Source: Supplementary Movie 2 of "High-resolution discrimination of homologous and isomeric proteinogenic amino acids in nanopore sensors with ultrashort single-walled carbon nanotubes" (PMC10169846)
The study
The authors build nanopore sensors from ultrashort carbon nanotubes placed in lipid bilayers and compare them with two protein pores, MspA and alpha-haemolysin, using electrical recording and optical imaging of ion flux.

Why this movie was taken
It is the MspA part of the optical comparison. There are no cells. An aqueous droplet rests on agarose hydrogel with a lipid bilayer between them; the pore is the M2-NNN mutant of Mycobacterium smegmatis porin A, made in E. coli. The hydrogel holds 0.75 M CaCl2; the droplet holds 1.5 M KCl, EDTA, 25 µM Fluo-4 (a dye that brightens on binding calcium) and 1.0 mM dTTP, a small molecule that can enter the pore. The bilayer is viewed by TIRF microscopy (488 nm, 100x objective). Single panel; the colours appear to be an intensity map, but no key is given. The paper gives 20 ms camera frames and a 7.1 × 7.1 µm region; whether the movie plays in real time is not stated. No clock or scale bar is visible.

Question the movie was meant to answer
What does the Fluo-4 signal at the bilayer look like, in place, brightness and time, when calcium can cross through MspA with dTTP present?

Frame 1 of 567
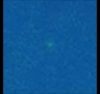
This system has no cells: a lipid bilayer separates calcium-rich hydrogel from a calcium-poor droplet, and an MspA pore is the route calcium can take across. MspA is known from other work as a funnel-shaped ring of eight subunits that narrows to a constriction about 1 nm wide; the M2-NNN mutations replace negative charges there with neutral residues and add positive ones elsewhere, helping anionic nucleotides enter. Calcium emerging into the droplet binds Fluo-4, which brightens, while EDTA should mop up calcium that spreads away, keeping the glow close to its source. TIRF excites only dye near the membrane, so a spot can report flux through a pore much smaller than the spot itself. The experiment asks whether dTTP, by occupying the constriction and obstructing ions, changes that flux over time.

At this moment calcium entry appears weak and confined to one place: a single faint Fluo-4 spot, probably about half a micrometre across, sits near the centre of an otherwise dim, nearly even membrane. That fits one MspA pore passing little calcium, perhaps because dTTP partly blocks it or the pore is in a low-conducting state. A fluorescent impurity or a small membrane leak could look similar; one frame cannot separate these.

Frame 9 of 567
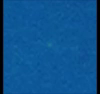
Calcium entry continues weakly at the same single site, with no clear opening or closing. The Fluo-4 spot is slightly fainter than at the start, but it rose and fell by about as much in between, so I would not call this a block by dTTP. Fluctuating calcium and dye near the pore mouth, or detection noise, could explain such flicker.

The source stays put, as expected for a pore held in place, perhaps by contact with the agarose; a freely diffusing protein might wander visibly, depending on the unknown playback rate. A stuck impurity would also stay still. No second source appears.

If dTTP enters and leaves the constriction much faster than a 20 ms exposure, as is plausible for such a small molecule, each frame would average many open and obstructed moments. MspA could then be interacting with dTTP while the glow shows only a low, steady average rather than distinct steps.

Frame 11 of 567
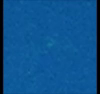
The membrane shows no definite change in calcium entry: the same fixed site still gives a weak Fluo-4 signal, so the putative MspA pore has neither clearly closed nor opened further. The compact spot becomes fainter and more ragged, first drawn out and then patchy, but these changes are close to the background flicker and do not establish a dTTP block.

The ragged outline probably does not trace the shape of the calcium cloud. Free calcium typically diffuses about a micrometre in under a millisecond, so over a 20 ms exposure the cloud around one pore should average to a smooth, roughly round glow. With so few bound dye molecules emitting, photon noise and video compression could break up that outline. Brief dTTP occupancy could still lower the average flux slightly, but a change this small cannot reveal it.

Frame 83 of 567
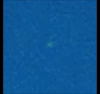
Calcium entry at this site bursts to strong flux and then falls back to weak, uneven entry, so the pore seems to switch between conducting levels. The Fluo-4 spot begins to brighten at frame 13, is compact and bright from 17 to 22, when it stands several times further above the membrane than at 11, and loses more than half of that between 22 and 23. It recovers partly around 32 to 36, is almost lost at 43, then stays weak and flickering, with a short return at 57 and 58, until it is compact and fairly bright again now. This weakens my earlier picture of a low, steady average: at least some of the fluctuation is slow enough to see.

The glow returns in the same place, so the pore probably stayed in the bilayer while its conductance fell and recovered. Calcium and bound dye should disperse within milliseconds, so brightness should follow flux closely, as the one-frame fall suggests. dTTP obstructing the constriction could cause the dim phase, but if each movie frame is one 20 ms exposure, that phase lasts most of a second, long for one small molecule. Clustered brief blocks or spontaneous MspA gating are alternatives; in a related mutant, MspA pores began to close at about 40 to 50 mV (PMC3377714), but the voltage here is not stated. Simple bleaching would not recover, although a blinking impurity could.

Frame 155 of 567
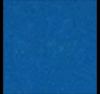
Calcium entry builds into a second bright phase and then drops to a low level near the detection limit, a second high-to-low swing that makes switching between conducting states more convincing. The Fluo-4 spot grows from about frame 101 and is brightest around 106 to 110, only about half as far above the membrane as in the burst at frame 22, and with one-frame dips at 100 and 111. It is still clear at 119 but close to background by 123; afterwards it averages about a third of its level in the bright phase, with a faint flicker at 153 and 154, and is no stronger than background mottling now. The surrounding membrane keeps its brightness, so dye depletion or a loss of illumination is unlikely, and the cause is probably local to the pore.

The fall took about four frames, though some frames from 95 to 112 are repeats, so durations there are stretched. At 1.0 mM, dTTP should probably meet the pore many times per second, so single captures would be expected to produce rapid flicker rather than these prolonged bright and dim phases. Slow gating of MspA, or a longer-lived obstruction, fits more easily. Whether strong flux returns here will help separate partial closure from loss of the pore.

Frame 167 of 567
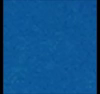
The pore has probably stayed in the membrane in a low-flux state, letting through just enough calcium to show now and then. A faint Fluo-4 glow appears at the original site at frames 157 and 159, is missing at 161, is clearest at 163 and 165, and is lost again now. Each appearance alone is marginal, and at 163 a patch elsewhere is nearly as bright, but noise would be less likely to keep picking the same place. That argues against the pore having left, though a blinking impurity remains possible.

None of these glimpses approaches the strong phase around frame 107, so I would not call them a reopening. An average flux near the detection limit could produce them by photon noise alone. Brief partial recoveries, as dTTP leaves the constriction or MspA gates, would look the same, so the cause of the low state stays open.

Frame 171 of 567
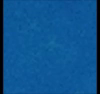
The pore is probably still in its low-flux state, with calcium entry hovering around the detection limit rather than truly recovering. Fluo-4 shows no distinct glow at the original site at frames 167 and 168, then a faint one there at 169, 170 and now, far weaker and more diffuse than the strong phase around frame 107. Patches elsewhere in the membrane are nearly as bright, so I would not call this a reopening.

The recurrence at one place slightly strengthens the view that the pore never left. If the three faint frames are real and each is a 20 ms exposure, calcium must have kept arriving: Fluo-4 typically releases calcium within milliseconds and diffuses away, so a single brief burst would not last. Video compression can carry faint signal between frames, however. Whether dTTP or MspA's own gating keeps flux low remains unresolved.

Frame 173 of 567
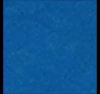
The pore appears to remain in its low-flux state, with no resolved change in calcium entry. The weak Fluo-4 glow at the original site looks patchier at frame 172 than at 171, but its brightness is the same within noise and still slightly above the mottling elsewhere. There is therefore no evidence of a new dTTP block or of a further drop in MspA conductance.

Frame 173 is the same image as 172, so it adds no new measurement. The movie repeats a camera frame now and then, at intervals of roughly 27 frames apart from denser repeats early on. Frames 169 to 171 are all different images, so the faint glow there still counts as three frames, although compression can carry some signal between them. Repeats this rare stretch durations counted in movie frames only slightly; whether each distinct frame is one 20 ms exposure remains unstated.

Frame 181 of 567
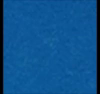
The pore is probably still in its low-flux state, with calcium entry flickering near the detection limit and no lasting recovery. Fluo-4 shows no distinct glow at the original site at frame 174, a small, compact one at 175 and 176, none at 177, a similar one at 178, and only weak traces at 180 and now.

The glimpse at 175 and 176 stands out from the background and lasts two frames; that at 178 lasts one. Dye and calcium should clear within milliseconds, so short rises in flux could appear and vanish this fast, as when dTTP briefly leaves the constriction or MspA flickers partly open. A few extra photons on a low average would look much the same, so I would not count them as openings. The background mottling differs between these frames, so they are separate exposures, and the renewed glimpses at one site favour a pore that remains in the bilayer.

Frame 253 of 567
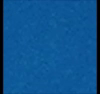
The pore probably remains in the bilayer and lets in more calcium for moments at a time, so its low state is better described as a weak, flickering flux than as a steady one. Fluo-4 gives short, compact glows at the original site at frames 182 to 185, 189, 193, 199 (the clearest), 209 and 217, and a longer weak one around 230 to 236. Between them it sinks to background, as at 211, 218, 224 to 228 and again now.

The swings exceed the noise measured in the surrounding membrane and the jitter of the steadier, brighter stretch around 84 to 99, which weakens my suggestion that photon noise alone explains the glimpses, although none matches the strong phase around frame 107. The rises at 189 and 217 last a single frame, so a few tens of milliseconds of larger open fraction would be enough if frames are 20 ms exposures. MspA gating could produce them, or dTTP obstructing the constriction less for a moment. A blinking impurity is still not excluded.

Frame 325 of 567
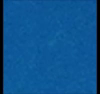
The pore probably remains in its weak, flickering state, admitting short bouts of calcium without returning to strong flux. Fluo-4 gives short glows at the original site at frames 268, 275, 281, 289 and 294, and its clearest at 305 and 306, then stays near background from about 308 to 322; now a diffuse, faint patch lies at the site, too weak to count as a reopening. Averaged over this stretch the site stays brighter than the membrane around it, so some calcium probably still trickles in. These glows favour a pore still held in the bilayer, although a blinking impurity would also stay put.

No frame since 119 has approached the strong phase at 107, so the low state has outlasted the earlier bright phases. One dTTP molecule is unlikely to stay in the constriction that long; repeated captures, slow MspA gating, or a changed voltage across the bilayer (not stated) could each keep flux low. The surrounding membrane has not brightened, so calcium is not visibly building up in the droplet, as expected with EDTA present and so little entering.

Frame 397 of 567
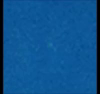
Calcium entry has become more frequent and stronger, so the pore seems to be leaving its low state, though not yet for sustained strong flux. At the original site Fluo-4 now gives short bursts, many of one to a few frames, at 326, 333, 342, 345, 353, 362 and 372, with the brightest at 385 to 387, about as bright as the phase around frame 107; between bursts it falls to background, as at 349 and 354. After 370 it rarely goes dark, and it is weaker and ragged now. The average brightness is about one and a half times that of the previous interval.

This recovery argues that the pore never left the bilayer and that the long low phase was reversible, not a lasting loss of dye or calcium gradient. A slow shift in MspA gating, raising the fraction of time spent open, fits well. Less frequent dTTP obstruction would look the same, but its concentration should hardly change, so a change in the pore or voltage seems likelier. A blinking impurity could still mimic this.

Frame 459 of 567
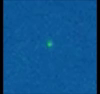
The pore has moved from short bursts to continuous detectable calcium entry, and over the last fifteen frames its flux climbs to a strong level. At the original site Fluo-4 stays above background throughout, though very faint at 434 and weak at 443, with brighter moments at 420 to 424, 439 and 441. From about 449 it rises through successively higher crests at 452, 457 and now, with dips between, to a level clearly above the phase around frame 107 and the highest since frame 22. Whether it will last is not yet clear.

The modest level before the climb fits a pore whose interruptions are averaged within each exposure, whether by dTTP visits or fast MspA flicker; a partly conducting state would look alike. The climb would then mean progressively fewer interruptions more easily than one switch to a fuller opening. The glow gains brightness without widening, as expected if diffusion and EDTA set the cloud's size while flux sets its intensity. Strong flux returning at the same place confirms that the low phase was reversible, and the graded levels somewhat weaken a simple on-off blinking impurity.

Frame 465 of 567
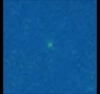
The pore stays in its conducting phase, but calcium entry fluctuates from frame to frame rather than holding at one strong level. The Fluo-4 glow eases from frame 459 to 461, drops clearly at 462, returns at 463 to about the brightness of 459, dims again at 464 and partly recovers now. It never disappears and stays in place, so the pore keeps passing calcium even at its dimmest.

Dips that come and go within about one frame are the kind of signal brief dTTP visits to the constriction could leave: obstruction for part of an exposure would lower the glow without erasing it. Fast MspA flicker, or noise in a small photon count, could do the same, and without a dTTP-free comparison I would not assign these dips to capture. The climb to 459 was made of similar crests and dips, so that crest need not mark a switch to a fuller opening.

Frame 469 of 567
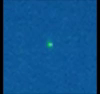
The pore keeps passing calcium throughout, and its flux then rises sharply within a single frame. The Fluo-4 glow dips a little at frame 466, recovers at 467 and 468, then becomes compact and clearly brighter now, about as bright as at the peak of the burst at frame 22. That last step exceeds the differences among 465 to 468, so photon noise alone explains it less easily, though one bright frame does not establish a lasting change.

After the crests at 457, 459 and 463, this looks like another brief return to high flux from a lower level that never reaches zero. One reading is that the crests are exposures in which MspA is open with few interruptions, while dTTP visits or rapid gating lower the average in between. The lower level spans several frames, so it would need repeated brief obstructions, or one longer partly conducting state, rather than one short dTTP capture. The pattern supports fluctuation within a conducting phase over a single switch to full opening.

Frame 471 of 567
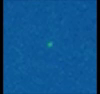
The pore falls back from its brief crest to a moderate calcium flux and stays there, still conducting. The Fluo-4 glow drops clearly between frames 469 and 470, then keeps about the same brightness now, compact and at the same site. The high level therefore lasted about one frame, which supports reading 469 as a crest within the conducting phase rather than a switch to a lasting fuller opening. So quick a fall also fits calcium and bound dye clearing fast, leaving little glow to carry over once flux declines.

The crest limits how dTTP could be acting. If the constriction were obstructed very many times per exposure, averaging should leave neighbouring frames similar, so a one-frame crest would need fewer, longer interruptions, or MspA gating on roughly the exposure timescale. Photon noise may exaggerate the peak, and without a dTTP-free comparison neither cause can be assigned.

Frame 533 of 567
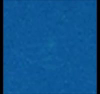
The pore goes on conducting calcium at a mostly modest, fluctuating level, broken by one short return to very high flux, and then fades to a low level. The Fluo-4 glow declines gradually from frame 472 to about 483, flashes for one frame at 485 and sinks almost to background at 486. It then holds at a middling level until it leaps at 505 and 506 to the brightness of frames 22 and 469, and drops back within one frame at 507. From about 528 it weakens, and it is only a faint trace now, while the surrounding membrane keeps its brightness, which again points to a change at the pore. One near-dark frame could still be a deep, brief dip rather than a return to the low state.

Flux now seems to vary on two timescales: jumps between neighbouring frames, and phases in which glow is strong or weak over many tens of frames. Independent dTTP captures at constant concentration should not cluster like that. They might contribute to the fast flicker, but the slow phases more likely reflect MspA changing state, or voltage, which is not reported. That the highest crests of separate phases reach a similar brightness would fit one pore with a common fully open level.

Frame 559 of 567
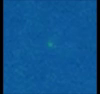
The pore is still switching between strong and weak calcium entry, so the near-dark frame at 533 did not mark a lasting return to the low state. The Fluo-4 glow is back already at frame 534, falls almost to background at 536 and is bright at 537. It then flickers between a faint trace, as at 542, 545, 546 and 550, and a clear spot, as at 543, 544 and 549. It strengthens from 553 to a bright stretch at 556 to 558 and is somewhat weaker now.

These swings take from one frame to perhaps a dozen, which fills the gap between the fast flicker and slow phases I described and makes two separate timescales less certain. MspA moving among several conducting states could give such a spread. dTTP visits to the constriction could also contribute, since the dim moments between 542 and 550 last only one or two frames and do not need one long capture. Recovery at the same place again argues against pore loss, dye bleaching or a spent calcium gradient.

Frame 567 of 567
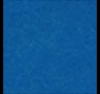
The pore keeps conducting calcium but now drops out almost completely from one frame to the next. Fluo-4 glows clearly at frames 559, 560 and 562 with a partial dip at 561, shrinks to a diffuse trace at 563, returns at a middling level from 564 to 566, and is barely distinguishable from background mottling now. The recovery after 563 shows that dip was reversible; the movie ends before the last loss can be tested, so it could be another brief interruption or the start of a low phase.

These dips are deeper than those around 462 and 464, which never erased the glow. To lose nearly all the signal, flux must be low for most of an exposure, so interruptions probably last about a frame or come in dense clusters. dTTP held in the constriction or MspA gating could do this. Overall, the movie supports one fixed, fluctuating calcium source, probably a single MspA pore, but cannot by itself assign the fluctuations to dTTP.

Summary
A lipid bilayer separates calcium-rich hydrogel from a droplet containing Fluo-4, EDTA and dTTP, and MspA gives calcium a route across. Entering calcium lights Fluo-4 at the pore mouth, while diffusion and EDTA keep the glow local. One fixed source, probably a single pore, was active throughout. Flux was modest at frames 1 to 11, burst to one of its highest levels at 17 to 22, and fell sharply at 23 to weak, uneven entry until about 82. A second, weaker bright phase peaked around 106 to 110 and was over by 123. A long low state followed, with a weak average glow and short flickers such as 199, 217 and 305. Bursts became frequent from about 326, and glow was continuous through 398 to 533. Flux climbed to crests at 459, 463 and 469, and peaked again at 505 and 506. It then swung between near-dark (536, 545) and bright (556 to 558), ending near background at 567. About 30 of the 567 frames repeat their neighbour; if each of the other 537 or so is one 20 ms exposure, the movie spans nearly 11 s.

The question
The movie answers the descriptive question clearly for this one source. The Fluo-4 signal is a single compact spot, about 0.35 µm across at half its height if the field is 7.1 µm wide, and it does not widen as it brightens. Its brightness is graded, from undetectable (43, 218) through faint (11) to strong (22, 469, 506); the display's intensity map is uncalibrated, so ratios are approximate. In time it fluctuates irregularly, from one-frame changes (22 to 23, 506 to 507) to a low phase lasting some two hundred frames, and it repeatedly recovers. The movie only partly answers what this means. The authors' caption attributes the blinking to dTTP blocking calcium. Without a dTTP-free control, simultaneous current or known voltage, the movie alone cannot assign the dips to dTTP, and it cannot prove that the spot is one MspA pore. The two companion movies, of the nanotube and alpha-haemolysin, also contain dTTP, so neither serves as that control.

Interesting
First, activity clusters: the glow averages low from about 123 to 325 and is more than twice as strong from 398 to 533, far more clustering than chance reordering of the frames gives. Independent dTTP captures should not cluster this way, so MspA may shift slowly between conducting states; a related mutant begins to close at about 40 to 50 mV (PMC3377714). However, the nanotube in its companion movie, which has no protein gate, also shows slow bright and dim phases, so protein gating is not needed for such behaviour in general. I am sure of the clustering but unsure of its cause. Long recordings with and without dTTP at fixed voltage, with current measured, would test it.

Second, the source keeps conducting at intermediate levels, as at 461 to 468, while its three highest crests (22, 469, 506) reach nearly the same brightness. That could be one fully open level, with lower levels reflecting partly conducting states or fast interruptions averaged within an exposure. I have low confidence in choosing; high-bandwidth current recording during imaging, plus a dTTP concentration series, could separate them.

Third, the source shows no drift: its average position in bright frames agrees within about 10 nm between the two halves of the movie. Agarose contact might hold MspA still, as proposed for inserting perfringolysin O in a similar bilayer (PMC10086847), although an immobile, blinking impurity could also stay put. I am confident that it is stationary but not why. In a similar setup, driving M2 MspA with an alternating voltage made the spots follow it and so excluded contaminants (PMC8278974); the same test, with pore-free and calcium-free controls, would help here.

